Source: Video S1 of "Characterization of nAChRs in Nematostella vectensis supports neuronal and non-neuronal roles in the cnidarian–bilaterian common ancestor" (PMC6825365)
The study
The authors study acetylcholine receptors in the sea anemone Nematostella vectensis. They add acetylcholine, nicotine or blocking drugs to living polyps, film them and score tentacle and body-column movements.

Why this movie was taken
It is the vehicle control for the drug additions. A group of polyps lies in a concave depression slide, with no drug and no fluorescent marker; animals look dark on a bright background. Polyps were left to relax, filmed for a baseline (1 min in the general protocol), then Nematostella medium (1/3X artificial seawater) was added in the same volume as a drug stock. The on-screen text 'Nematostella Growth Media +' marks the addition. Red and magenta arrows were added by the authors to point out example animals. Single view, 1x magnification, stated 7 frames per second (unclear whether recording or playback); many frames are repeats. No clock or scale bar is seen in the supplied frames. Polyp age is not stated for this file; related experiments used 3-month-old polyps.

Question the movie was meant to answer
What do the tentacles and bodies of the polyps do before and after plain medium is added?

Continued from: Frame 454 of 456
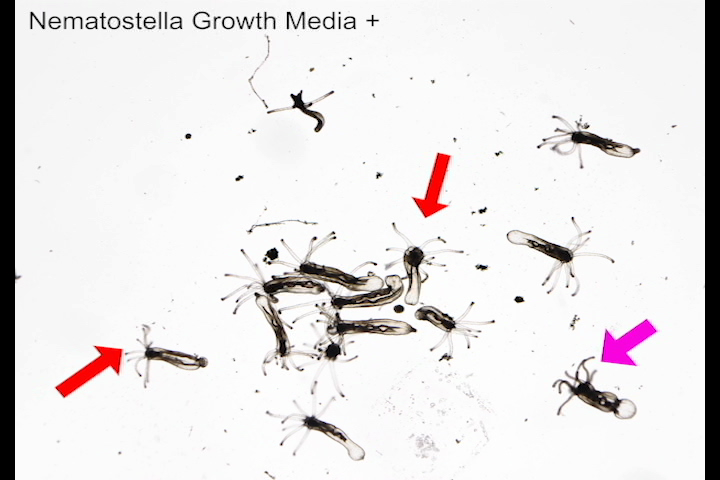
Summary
Each polyp moves by squeezing enclosed water. Circular muscle sends slow constrictions toward the physa, while longitudinal muscle in tentacles and mesenteries probably produces bends and withdrawals. Times are file frames; only about 61 images are distinct, each repeated some seven times, and the real rate is uncertain.

From frames 1 to 106 most polyps keep long tentacles and cycle out of step: the physa balloons, narrows to a dark tip and refills. Brief, reversible bends also occur. Water movement shows at frame 114 and the label at 121. The magenta-arrowed polyp withdraws in the next image (129), its column shortening by roughly 40%. The column is back to its former length by frame 159 and its tentacles fan out by 256, while its waves continue. Neighbours mostly stay extended. One separate unmarked polyp stops cycling from about frame 181 to 294, then contracts, arches and restarts (316–376). The most distant polyp partly withdraws between frames 361 and 376. The magenta-arrowed polyp contracts again between frames 414 and 429 and is re-extending by 454, as the distant polyp's tentacles also lengthen.

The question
Before addition, most polyps hold long, gently bending tentacles, and most columns make asynchronous peristaltic waves (frames 1–106). Afterwards they do much the same: both red-arrowed polyps keep extended tentacles (frames 159, 298, 454), and no group withdrawal follows. The exception is the magenta-arrowed polyp, which withdraws as the medium arrives (frame 129) and recovers (frames 159–256).

The movie clearly shows that plain medium does not cause a sustained or group contraction here. By contrast, in the paper's acetylcholine movie many polyps shorten their tentacles within a few images of the label and later re-extend, and in its nicotine movie most polyps contract and remain contracted to the end. This control only partly answers whether medium triggers individual withdrawals: a second one much later (frames 421–429) makes spontaneous activity plausible, but flow or touch remains possible. In Hydra, mechanical stimuli and spontaneous activity both cause contractions (PMC8324302). One slide with a short baseline cannot give withdrawal rates.

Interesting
1. Each cycling animal keeps its own period. The isolated polyp's physa closes about every 100 frames, the most distant one's about every 112, and the magenta-arrowed one's about every 142 (frames 54, 196, 339), even though a withdrawal falls within the first of those intervals. Its rhythm was therefore not obviously reset by contraction or medium. I am confident of the asynchrony and of these few intervals, but not of their source. Calcium imaging of neurons and circular muscle, with neural silencing, could locate it.

2. Both magenta withdrawals and the distant one begin when a ring has already ballooned the physa. In the magenta-arrowed polyp the balloon then enlarges, by about half in outline area the first time and a quarter the second, and shrinks as the column re-extends. The physa may hold displaced water and aid re-inflation, or that phase of the wave may favour contraction. I am moderately sure of the association, from only three events. Tracking dye in the gut cavity while measuring physa and column volumes, and touching polyps at known phases, would test both ideas.

3. One polyp withdraws strongly twice while the central red-arrowed animal never visibly does, and also shows no clear wave. Individuals may differ in excitability, although two events are weak evidence. Repeated measured flow pulses and sham trials on isolated, identified polyps, with long baselines, would separate stable differences from chance and contact.

